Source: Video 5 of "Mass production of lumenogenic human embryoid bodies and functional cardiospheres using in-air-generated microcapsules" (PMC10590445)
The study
The authors enclose human pluripotent stem cells in thin-shelled, hollow alginate microcapsules made by colliding liquid jets in air, let them aggregate, and expose them to mesoderm and then cardiac differentiation medium. They compare the resulting tissues with conventional, non-encapsulated cardiac cultures.

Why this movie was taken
It shows the non-encapsulated control, cardiospheres plated on a culture plate, for comparison with those in microcapsules. The cells are human embryonic stem cell derivatives (HES3 background); the paper does not say which reporter line is shown here. Brightfield only, no fluorescent marker, so dark areas are where little light passes. After a title card there is a single field of view. Scale bar 650 µm. The culture day, frame interval and playback speed are not given, and no electrical stimulation is mentioned for this movie. In other experiments the authors assessed contraction by fraction area change, the change in a tissue's projected area.

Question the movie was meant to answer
Do plated control cardiospheres show any movement or change in projected area over time, and if so, where and how clearly?

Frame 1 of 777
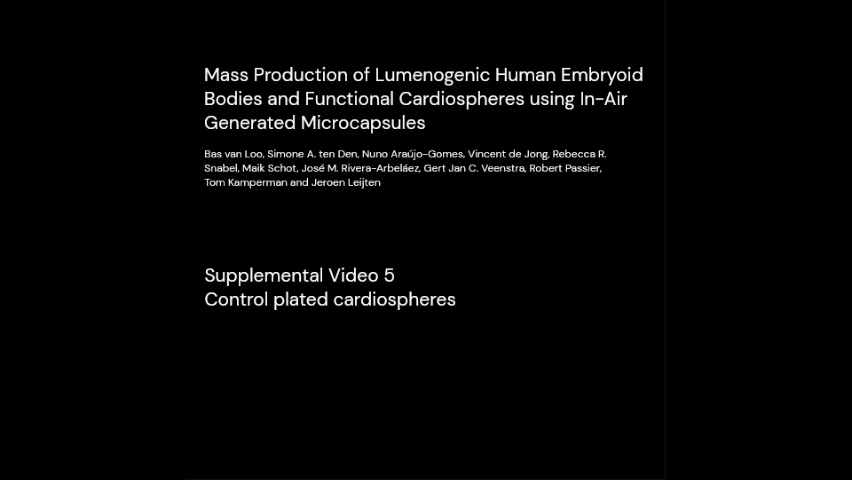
The system is human cardiac tissue derived from HES3 embryonic stem cells: aggregates pushed through mesoderm and then cardiac differentiation, here without a capsule and plated on a culture dish. Such cardiospheres usually contain cardiomyocytes along with some non-muscle cells.

In immature stem-cell-derived cardiomyocytes generally, membrane pacemaker currents and calcium cycling from the sarcoplasmic reticulum bring the cell to threshold without outside stimulation. Calcium entering through L-type channels triggers further release, calcium binds troponin, and myosin pulls on actin within the sarcomeres. Gap junctions pass the excitation between neighbours, so a well-coupled aggregate shortens as one and relaxes when calcium is pumped away. Adhesion to the dish should matter mechanically: anchored cells pull against a stiff surface, so contraction may appear as local tugging more than as a change in whole outline.

The movie asks whether these control tissues move or change projected area, and whether any movement is rhythmic and shared between aggregates. Repeated shortening and recovery would point to beating, whereas slow one-way change would suggest spreading, compaction or drift.

Their present state is still unknown, because this frame is only the title card identifying plated controls; no tissue is visible, so neither contraction nor quiescence can be inferred.

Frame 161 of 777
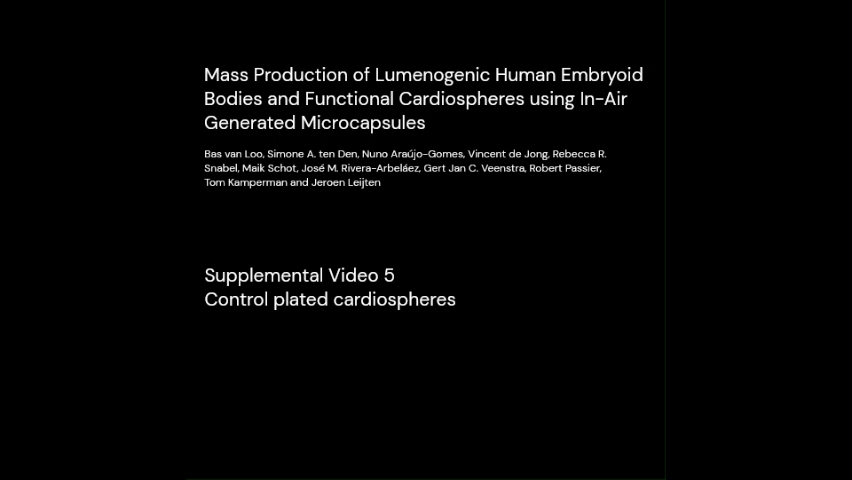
The cardiospheres have still not come into view, so this interval says nothing about whether their cardiomyocytes are contracting, resting or uncoupled. The title card is unchanged through frame 161, and its stillness must not be read as quiescent tissue. The word "Functional" in the paper's title printed there is the authors' claim about their cardiospheres in general, not evidence that these plated controls beat.

One practical consequence follows for the biology: any beat rate or area baseline has to be counted from the first frame that shows tissue, since the card occupies at least the first fifth of the movie and carries no physiological time. The expectations set out earlier, rhythmic shortening and recovery against slow spreading or compaction, and local tugging where adhesion holds the tissue, remain untested.

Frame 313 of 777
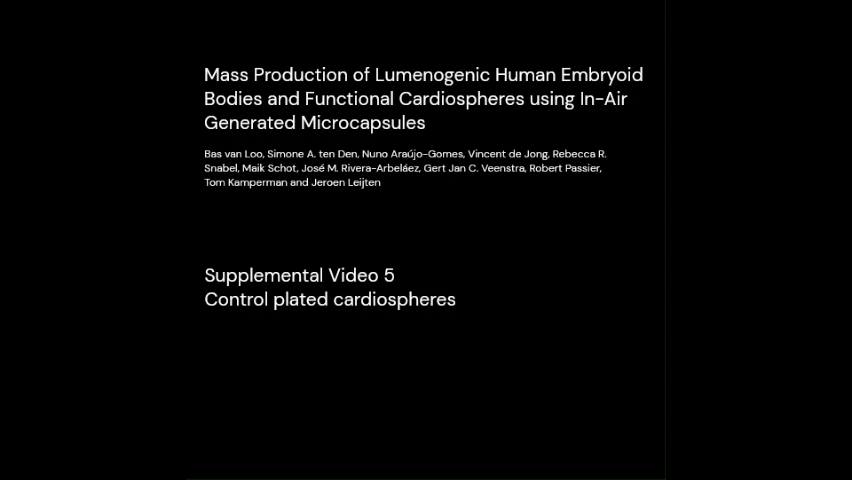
The plated cardiospheres remain out of view at frame 313, where the title card still stands unchanged, so the contractile state of their cardiomyocytes is as unknown as before. Neither beating nor quiescence gains or loses support from this interval.

What does change is how much evidence the movie can offer. The card now takes up at least two fifths of the frames, leaving at most about 464 in which tissue could appear. Because frame interval and playback speed are not given, that remainder cannot be converted into seconds or an expected number of beats. Immature human stem-cell-derived cardiomyocytes often beat spontaneously at roughly one beat every one to few seconds in other work, and some preparations pause between bursts. A short recording could therefore miss slow or intermittent activity, so stillness in the coming frames would be weaker evidence than repeated shortening and recovery.

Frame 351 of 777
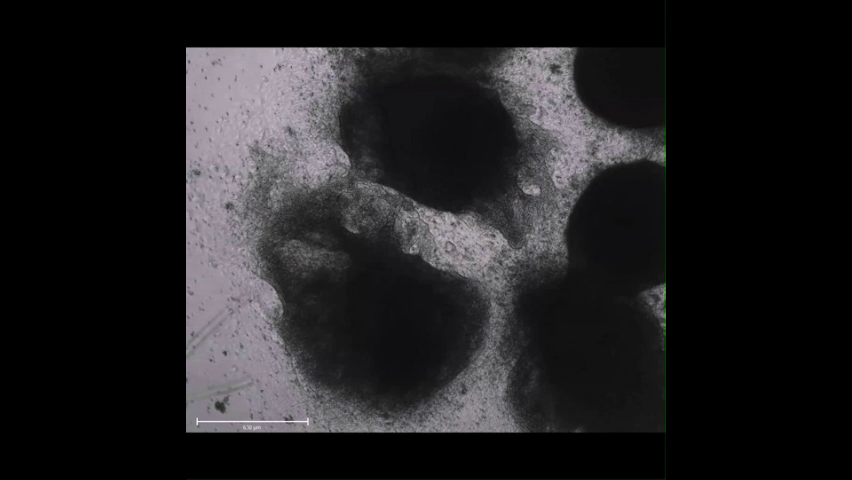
The cardiospheres have attached and cells have spread from them onto the dish, so this control is now a connected sheet-and-mound tissue more than a set of separate spheres. Several dense bodies, the fullest about 1 mm across by the scale bar, sit within a grainy cell layer that thins to scattered cells or debris at the open side. Thinner tissue joins neighbouring mounds, giving a possible route for mechanical pull and, if coupled cardiomyocytes lie in it, for excitation.

The mounds are dark because they are thick, which does not show that they are dead or muscular. Oxygen typically penetrates only a few hundred micrometres into dense tissue, so their cores are probably undersupplied. The spreading layer probably includes non-muscle cells, and the pale rounded pockets at the edges may be gaps or fluid-filled cysts.

This first tissue view is a starting outline; it cannot yet show beating. Thin bridges and free edges should reveal tugging best.

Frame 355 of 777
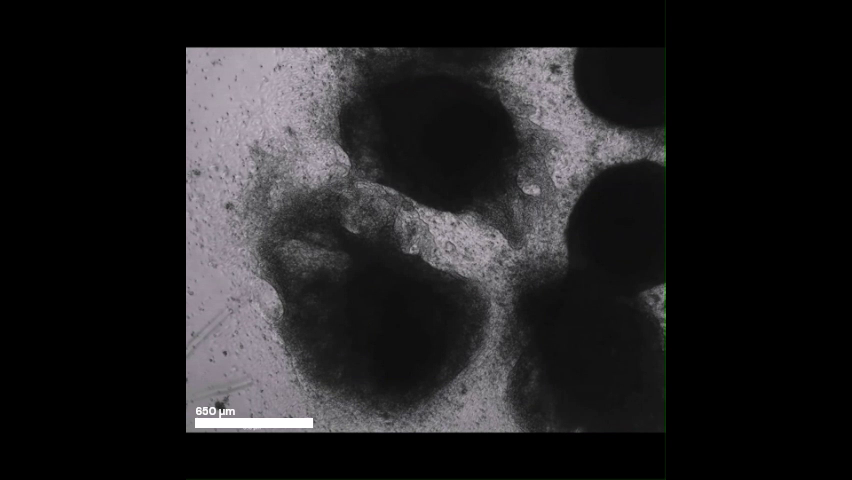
The two largest plated cardiospheres may be easing slowly back toward a longer length, but over these four frames the movement is too small to call. The thin tissue in the lower mound's lighter window creeps by only about 0.3 µm while the marks on the dish stay put. The mound outlines, the bridge of thin tissue between neighbouring mounds and the pale pocket on the open-side edge keep their shape, so there is no shortening or local tugging. The only clear change is a new scale bar laid over the original, which leaves the size of about 1 mm for the fullest mound roughly intact.

If the creep is real, it would fit the late tail of a relaxation, when calcium has been pumped away and stretched outgrowth slowly recoils. Tissue in that state would not yet be at rest, so these frames are an uncertain baseline. Quiescent cells, or cells contracting too weakly to move a thick, anchored mass, would look almost the same over so few frames.

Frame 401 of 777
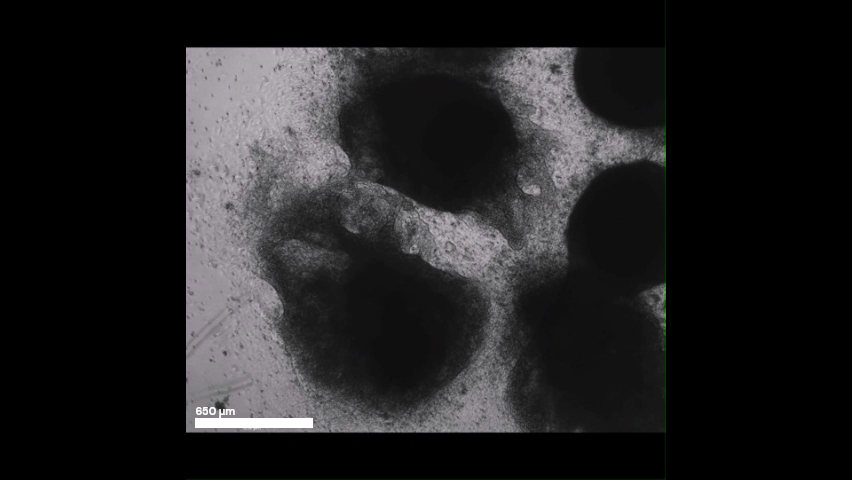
Two of the plated cardiospheres beat here: the dense body across the thin strip from the lower mound, and the smooth-edged sphere pressed against it. The dense body starts to draw in around frame 375 and its visible margin is most retracted near 387. The sphere follows about six frames later and is smallest near 391, when its visible outline has lost about 0.7% of its area and parts of its rim have moved inward by some 2.5 µm. Both then recover more slowly than they shortened; the sphere is about half recovered by frame 401.

This fast shortening and slower recovery is what cardiomyocytes produce when calcium is released and then pumped back. The same short delay could be excitation crossing from one body to the other where they touch, though only movement is seen here.

The two larger linked mounds do not join in. They finish easing back by one or two micrometres early in the interval and then lie still, so excitation does not appear to reach them from the beating pair. The corner sphere at the edge of the field is also still.

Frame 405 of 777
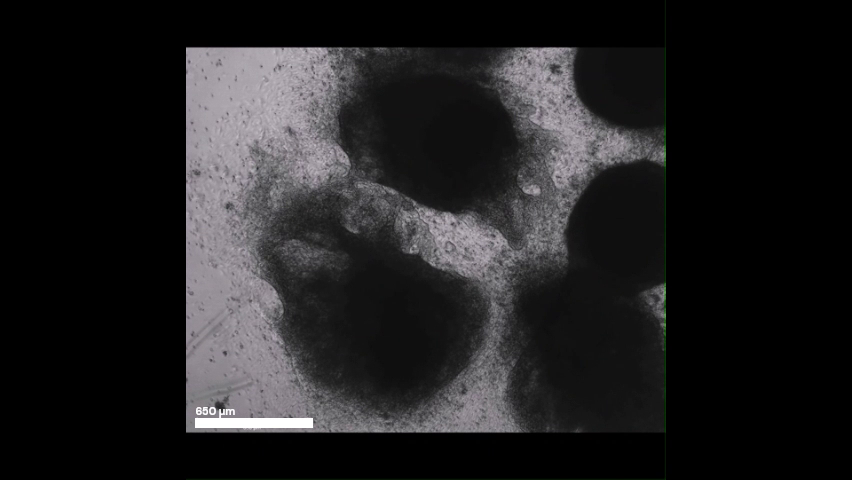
The smooth-edged sphere is still relaxing after its beat over these four frames. Its visible outline regains roughly a tenth of a percent of its area while the dense body touching it is almost back to its resting shape. Recovery this gradual fits calcium removal followed by elastic recoil of an attached aggregate.

The two larger mounds stay at rest. The lower mound's free margin, the thin tissue bridging it to the upper mound and the tongue of tissue nearby all hold their positions, and the cleft between the mounds neither widens nor narrows. A brief change in tint and darkness comes and goes without moving any edge, so it reflects imaging and not thickening of the muscle.

The contrast between a relaxing sphere and motionless mounds suggests that they do not share one rhythm. The still mounds could be between beats, quiescent, or shortening too weakly to move.

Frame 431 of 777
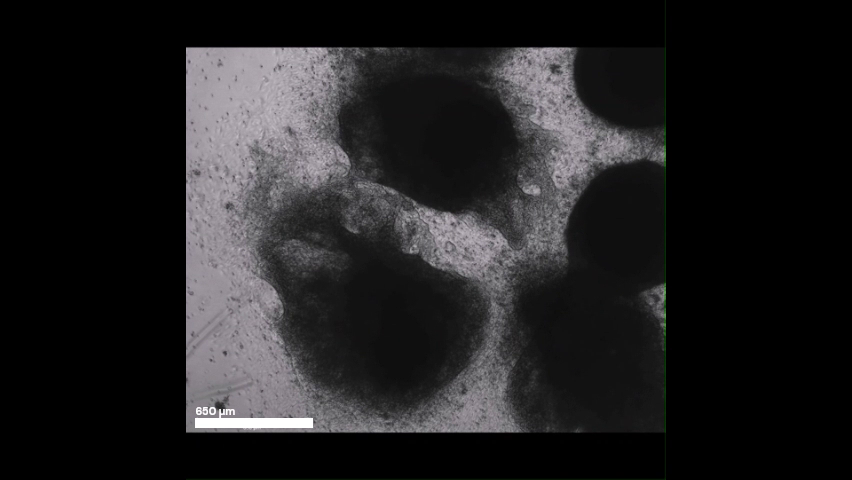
The smooth-edged sphere completes its slow relaxation over these 26 frames. Its visible outline, still about 0.3% small at the start, creeps back to its resting area by about frame 430, far more slowly than it shortened. The dense body beside it is already at rest. A long tail like this probably comes from elastic recoil of attached tissue as much as from the muscle switching off.

The two larger mounds show no beat of their own. The thin-walled pale pocket on the lower mound's free margin, the lighter window within that mound and the bridge to its neighbour keep their shape and spacing against specks on the dish, to well under a micrometre. The pocket's thin wall and the window should deform easily if nearby muscle pulled, so these mounds are resting, quiescent or too weak to show; brightfield alone cannot separate these.

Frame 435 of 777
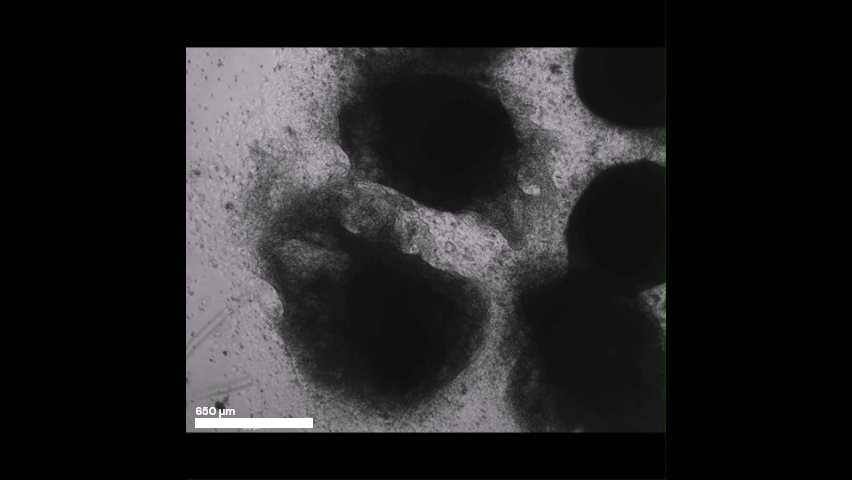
The plated cardiospheres show no resolvable contraction or relaxation over these four frames. The narrow strip of thin cell layer between the lower mound and its dense neighbour keeps its width, and the tip of the upper mound's tongue stays in register with specks and a ring-shaped structure in the layer beside it. The slight tint shift moves no edge, so it is no sign of tissue thickening.

This strip is a useful test because two thick masses face each other across it: if either shortened strongly, or both did so together, the gap should widen or the layer should stretch. Its steadiness argues against a large twitch at these margins in the moments compared. It does not exclude a pause between beats, or weak shortening deeper inside that the opaque mounds hide and adhesion to the dish resists.

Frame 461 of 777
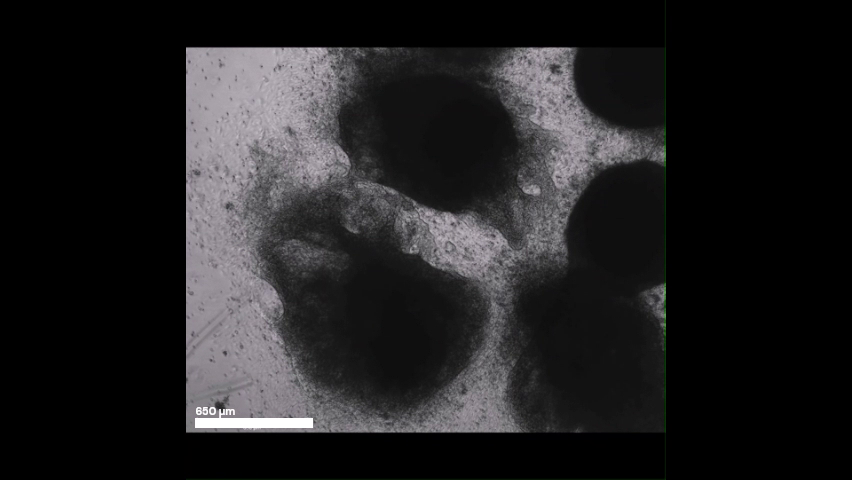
All the plated cardiospheres are at rest over these 26 frames. The lower mound's free margin and its pale pocket stay in register with specks on the dish, and the grainy texture within that mound's lighter window does not shift. This window is thin enough to pass light, so it tests movement inside the tissue as well as at its outline, and a strong pull from muscle around it should drag its borders. The smooth-edged sphere and the dense body beside it, which beat together near frames 375 to 400, hold their resting outlines too.

Tissue has now been in view for about 110 frames, and only that pair has beaten. A pause this long between beats is possible in immature cardiac tissue, so the stillness of the two larger mounds does not yet mean that they lack working cardiomyocytes. Their electrical and calcium activity cannot be judged from brightfield.

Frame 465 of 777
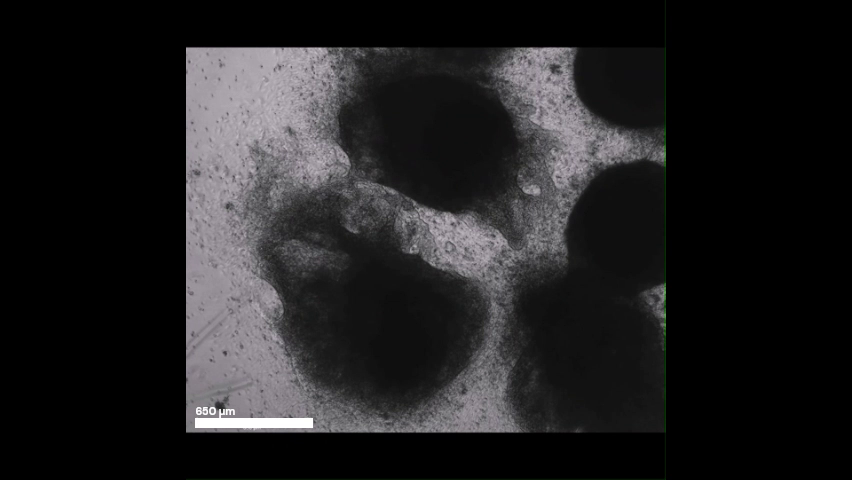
The thin tissue in the lower mound's window begins to move at the end of these four frames, shifting by roughly a micrometre toward the open-side margin. This is just above the resting jitter and could be the first local pull of a contraction, starting in the part of the mound around the window. An asymmetric tug would be expected if muscle on one side of the thin tissue shortened first.

The rest of the tissue has not responded. The strip of thin cell layer between the lower mound and its dense neighbour keeps its width, and the upper mound's tongue stays the same distance from the ring-shaped structure and specks in that layer. The shift in tint and contrast moves none of these edges and is an imaging change. Four frames cannot show whether this small movement will grow, so it is only a possible onset.

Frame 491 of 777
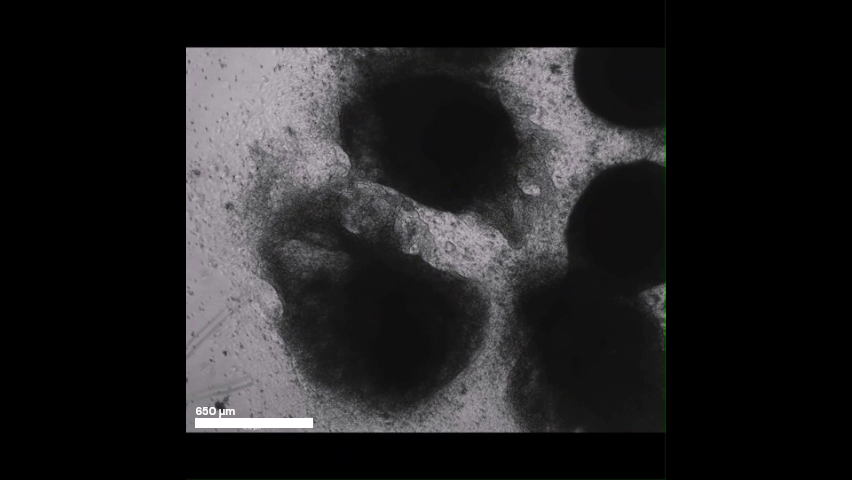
The two large mounds beat together in this interval, each shortening once and recovering. Around frame 467 the thin tissue in the lower mound's window is tugged about 3 µm toward the open-side margin, then swings some 15 µm into the mound by frame 475. The lower mound's margins draw inward, its far edge and pocket wall by about 6 µm, and its outline is smallest near frame 477, about 0.7% down in area. The upper mound follows about four frames later, stretching very slightly before it shrinks by about 0.4% near frame 481. Movement is half reversed by about 487, leaving a slow tail.

Shortening that converges on both mounds, while the dish marks stay still, is muscle contraction. The window region leads and the bridge moves before the upper mound's far side, so excitation probably crosses the bridge; in heart muscle, gap junctions carry such signals between cells (PMC10014111). A purely mechanical trigger is also possible.

The thin strip beside the lower mound is dragged with its margin, but the pull fades to nothing at the dense neighbour. That body and its smooth-edged partner do not beat.

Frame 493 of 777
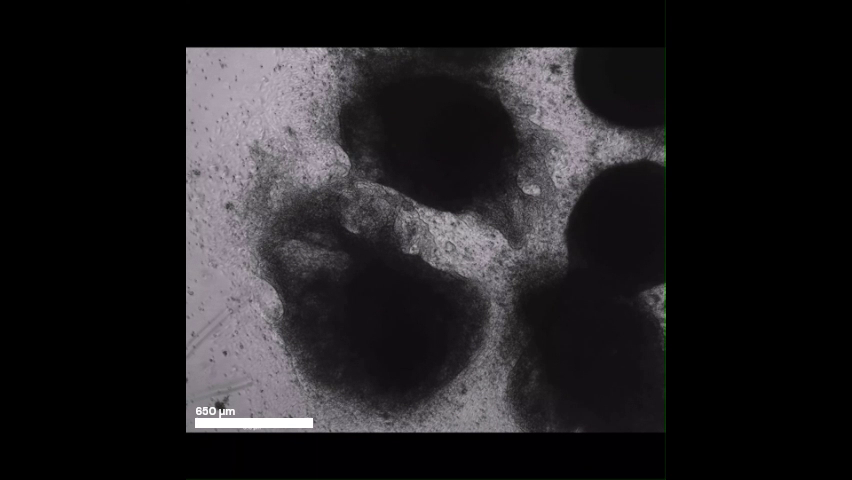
Both large mounds are in the late, slow part of relaxation over these two frames. The thin tissue in the lower mound's window is still 2 to 3 µm short of its resting place, and both outlines remain 0.1 to 0.2% small, creeping back by barely detectable steps. At this stage active force has probably fallen and elastic recoil of the attached outgrowth is setting the pace.

The lower mound's rounded margin has almost regained its distance from the dense neighbour across the strip of thin cell layer, and the thin flap on the mound's upper edge is back in register with the ring-shaped structure beside it. The mound and the surrounding layer shift in tint and contrast together, which is an imaging change and not a thickening of contracting muscle.

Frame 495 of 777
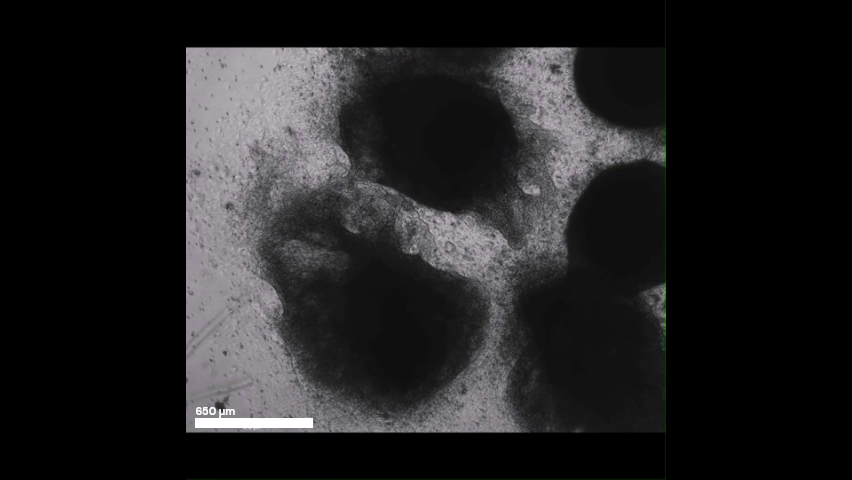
Relaxation of the two large mounds continues at the same slow pace over these two frames. The window tissue in the lower mound is now about 2 µm from its resting place and the outlines are within about 0.1% of their resting area. The lower mound's flap-lined upper edge and its rounded margin facing the dense neighbour move too little to measure between these two frames.

The slow tail says more about passive recoil of tissue fixed to the dish than about new muscle activity, and there is no sign of a second twitch riding on it. The overall tint shifts across tissue and bare dish alike, so it comes from imaging and not from thickening muscle.

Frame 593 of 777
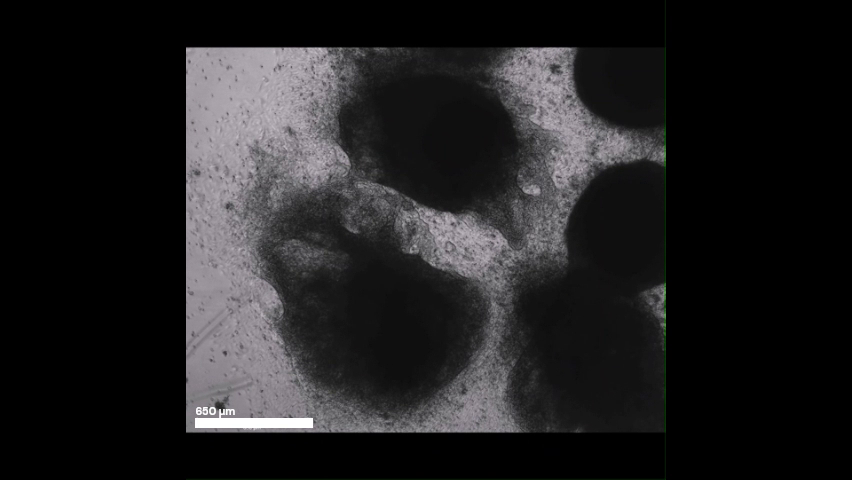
The two large mounds finish relaxing and then rest for most of these 98 frames. The lower mound's window tissue drifts back its last 2 µm or so, mostly before about frame 520, and both outlines regain the last 0.1% of their area. After that, the window, the thin wall of the pale pocket, the upper mound's tongue and the bridge hold their positions against specks on the dish.

A long rest after one coordinated beat fits immature cardiac tissue with a slow spontaneous rhythm, in which pacemaker cells take time to bring the membrane back to threshold. Because the mounds return to their starting outlines, the earlier shortening was a reversible contraction and not compaction or detachment. The smooth-edged sphere, the dense body touching it and the corner sphere also stay still, so no aggregate in view contracts in this stretch.

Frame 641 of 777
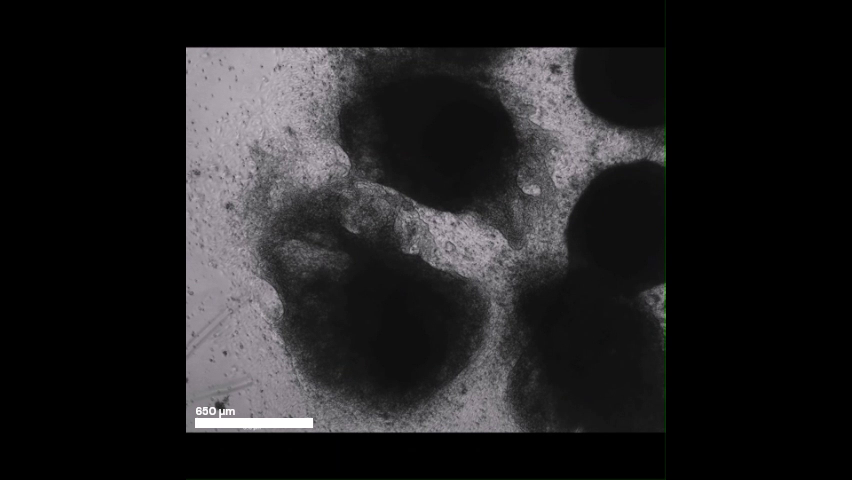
The two large mounds beat together a second time. The lower mound's window is again tugged about 3 µm toward the open-side margin near frame 601, then swings some 15 µm inward by frames 609 to 613, and the pale lobe along its upper side becomes more sharply divided as the thin tissue folds. The lower mound's outline is smallest near frame 613, about 0.7% down in area, and the upper mound's near 615, about 0.4% down. Both are more than half recovered by about 625; by 641 the window is within about 1.5 µm of rest.

The beat starts about 136 frames after the one before it and repeats its order and size: window region first, then bridge, then the upper mound's far side. Such repetition points to one leading site that excites both mounds, probably through coupled muscle in the bridge, although the electrical signal is not seen.

The smooth-edged sphere and its dense partner do not beat with them. Only the thin layer facing the lower mound is pulled, so that gap passes some force without visibly triggering the pair.

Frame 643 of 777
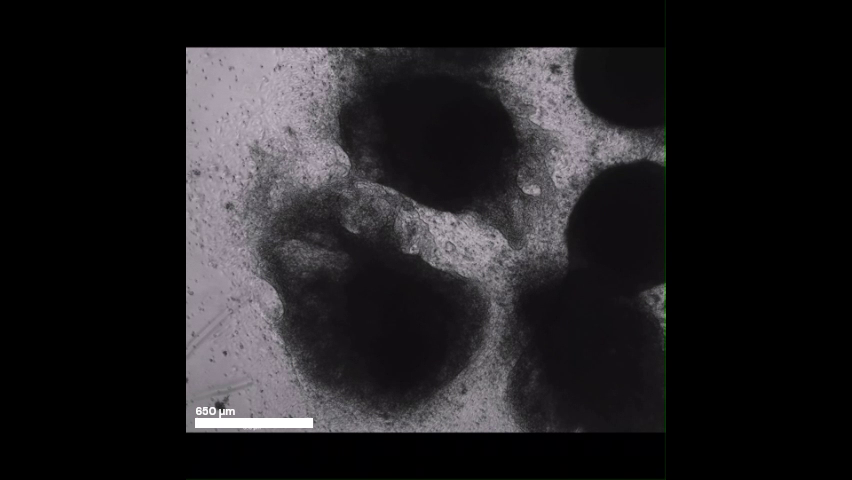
The large mounds are in the last part of their relaxation over these two frames. The window tissue in the lower mound lies about 1 to 1.5 µm from its resting place and the outlines are within 0.1% of their resting area, with almost no change from one frame to the next. The thin cell layer between the lower mound and its dense neighbour has regained its width, and the upper mound's tongue is back at its resting distance from the ring-shaped structure and specks in that layer.

The pale lobe in the lower mound's window keeps its borders here, as expected once the fold made by the beat has opened again. The tint shifts across tissue and bare dish together without moving an edge, which points to imaging and not to muscle thickening.

